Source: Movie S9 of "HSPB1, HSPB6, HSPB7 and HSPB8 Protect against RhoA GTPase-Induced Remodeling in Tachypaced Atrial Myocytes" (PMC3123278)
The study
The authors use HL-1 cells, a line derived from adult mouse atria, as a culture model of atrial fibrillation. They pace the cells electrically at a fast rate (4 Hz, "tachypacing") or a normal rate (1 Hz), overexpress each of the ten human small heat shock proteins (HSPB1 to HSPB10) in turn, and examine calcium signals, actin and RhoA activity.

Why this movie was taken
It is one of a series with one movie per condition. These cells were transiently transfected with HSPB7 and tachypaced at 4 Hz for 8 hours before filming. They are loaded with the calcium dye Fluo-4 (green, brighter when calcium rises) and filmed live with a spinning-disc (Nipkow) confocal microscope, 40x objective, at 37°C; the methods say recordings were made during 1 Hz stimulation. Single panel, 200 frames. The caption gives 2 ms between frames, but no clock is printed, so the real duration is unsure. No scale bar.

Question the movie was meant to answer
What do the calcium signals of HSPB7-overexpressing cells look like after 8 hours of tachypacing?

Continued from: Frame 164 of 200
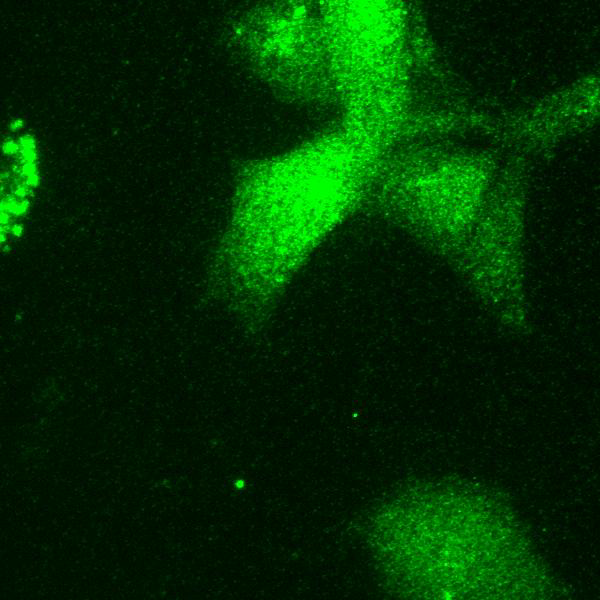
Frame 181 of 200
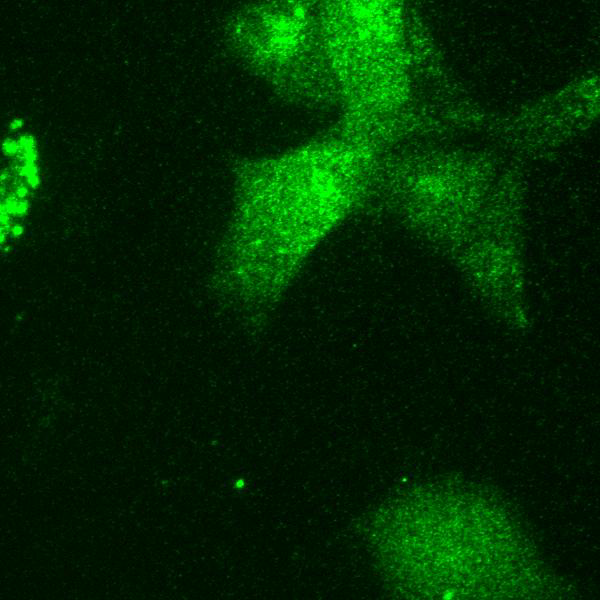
The connected myocytes clear the rest of their sixth transient, with SERCA and the sodium-calcium exchanger probably returning most of the released calcium to the sarcoplasmic reticulum or out of the cell. The lower left-hand cell's saturated core shrinks mainly by frame 173, and only a few bright spots remain by 181. Outside that core its signal falls until about frame 178 and then nearly levels off, so it comes close to rest before the next beat.

The rounded right-hand cell dims until its straight border is faint, as calcium there approaches its slender neighbour's. Two specks flash in it at frame 175 and are gone by 178; sparks are possible, but similar specks appear outside cells. The dip at 173 and rebound at 175 look like flicker.

The 30-frame rhythm predicts release at about frame 182, and at frame 181 the upper left cell and the far end of the lower left-hand cell are already about 15% brighter than just before, as they were one frame ahead of earlier upstrokes. These two cells therefore repeatedly lead the group. The isolated cell drifts down to a low level.

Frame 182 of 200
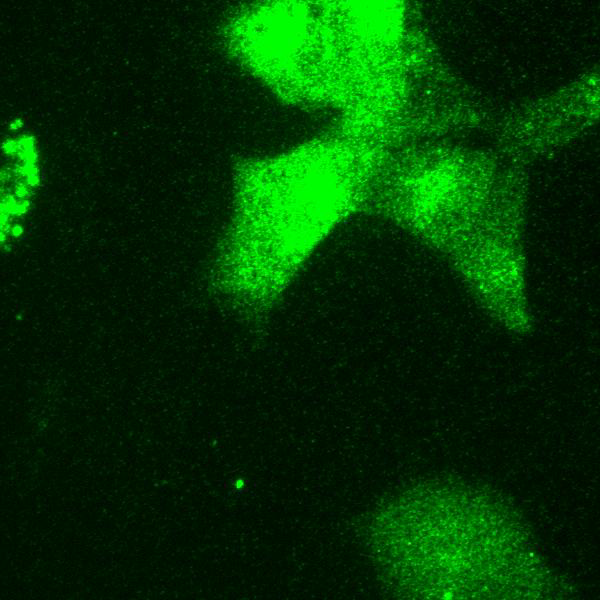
The connected myocytes fire their seventh calcium transient on the frame the rhythm predicted, so the sarcoplasmic reticulum has refilled and its ryanodine receptors have recovered for every beat seen. Within one frame Fluo-4 saturates most of the upper left cell, the top of its neighbour and the core of the lower left-hand cell. The upper left cell swings most, from dim with granules to nearly saturated, which fits its early start and fast clearance.

The rounded right-hand cell again leads from its slanted patch, its slender neighbour brightens more diffusely and the outlying process barely rises yet. Seven beats with this pattern make a fixed difference in triggering or release likely, though an overlapping cell could still explain the patch.

At 2 ms per frame these beats would come at about 17 Hz, implausibly fast for HL-1 cells, whereas 1 Hz gives roughly 33 ms. The isolated cell shows no sharp rise with the group.

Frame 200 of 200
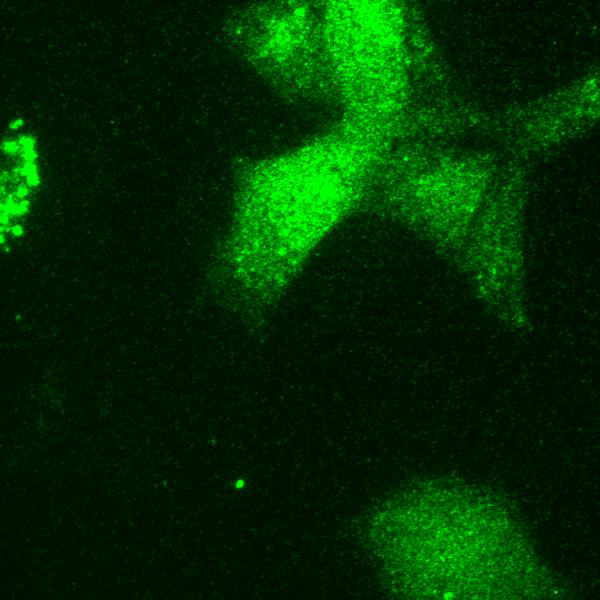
The connected myocytes complete their seventh release and are partway through clearing it when the movie ends. The outlying process gives another large response, its signal roughly quadrupling by frame 186 with the outer part staying high for several frames, as on the second beat; the beats between were much weaker. Calcium in the rounded cell broadens beyond its early patch, filling it to the straight border by frame 188. The upper left cell dims by frame 188, while the lower left-hand cell stays broadly saturated to 191 and shrinks to a small core by 197. Little changes between 197 and 200, within the usual flicker.

The isolated cell also rises, by about 14% around frame 184, its clearest event, then declines. Its rises have come at irregular intervals and once ahead of the group, so it handles calcium weakly and on its own timing.

Over seven beats, most of these cells answer the movie's question with regular transients and no skipped beats; release, uptake and extrusion still work together after tachypacing, though the outlying process releases very unevenly. Saturation prevents a fair judgement of amplitude in the brightest cells. Crediting HSPB7 would require matched tachypaced cells without it, normally paced controls and a marker for expressing cells.

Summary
The connected HL-1 myocytes turn repeated excitation into calcium transients: known excitation-contraction coupling has L-type entry trigger ryanodine receptor release, then SERCA and the sodium-calcium exchanger clear the calcium. Fluo-4 reports seven transients, with upstrokes at about frames 2, 32, 62, 92, 122, 152 and 182. From the second beat on, the upper left cell and the far end of the lower left-hand cell start a trace one frame earlier; the outlying process and much of the rounded right-hand cell catch up one to three frames later. The upper left cell loses half its signal about six frames after onset, and unsaturated cytoplasm in the lower left-hand and rounded cells after about eight, while ovals in their middles take thirteen or more. No beat is skipped and no extra release appears in the group. The outlying process responds unevenly, from a 0.7-fold to a threefold rise. The isolated cell shows only small, irregular rises, and the clumped cell none. Companion cultures share the 30-frame rhythm, so 1 Hz pacing is likely: a frame lasts about 33 ms and the movie about 6.6 s. The captioned 2 ms would imply an implausible 17 Hz.

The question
The movie answers the descriptive question partly. After 8 hours of tachypacing, most connected cells in this HSPB7-transfected culture give regular, near-synchronous transients that rise fast and decay slowly. Unsaturated areas rise about 1.0-fold (median) and the averaged signal halves in about 7 frames. Measured the same way in single companion fields, normally paced cells rise about 1.7-fold and halve in 6-7 frames, and tachypaced cells without added HSPB about 0.4-fold and 10-11 frames. This fits partial preservation with HSPB7, but one field each, unknown display settings, saturation and no expression marker forbid a firm claim. HSPB7 fields with mock or siRNA treatment (target not stated in the caption) both show large rises, about 1.6- and 1.35-fold, so they do not settle the cause.

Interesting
The outlying process rises about threefold on the second and seventh beats but only 0.7- to 1.8-fold on the others, with large responses strongest in its outer part. It may have incomplete store refilling or unreliable triggering. The variation is clear, the cause unknown. In other work, HL-1 cultures gave alternating or irregular transients when paced at short intervals (PMC3596315). Imaging the whole cell with a voltage dye, and caffeine to test its store, would separate these.

The isolated cell is not silent. Its Fluo-4 rises by about 10-14% around frames 6, 42, 70, 126, 149 and 184, with only a weak change near frame 100, then fades slowly; the clumped cell shows nothing like it. The intervals are irregular and the rise at 149 precedes the group's upstroke, so weak spontaneous events seem more likely than paced release. I am confident of the rises, less of their source. Pausing the stimulus would test this.

The rounded right-hand cell repeatedly starts from the same slanted patch, while an oval beside it rises late and decays slowly. Nuclear calcium behaves like that oval in other heart cells (PMC6373492), so the patch may be release-rich cytoplasm next to the nucleus; an overlapping early-firing cell could also explain it. Similar slow ovals in neighbouring cells mean that part of the apparent difference in recovery may be nuclear or due to saturation. Nuclear and ryanodine receptor staining would test this.

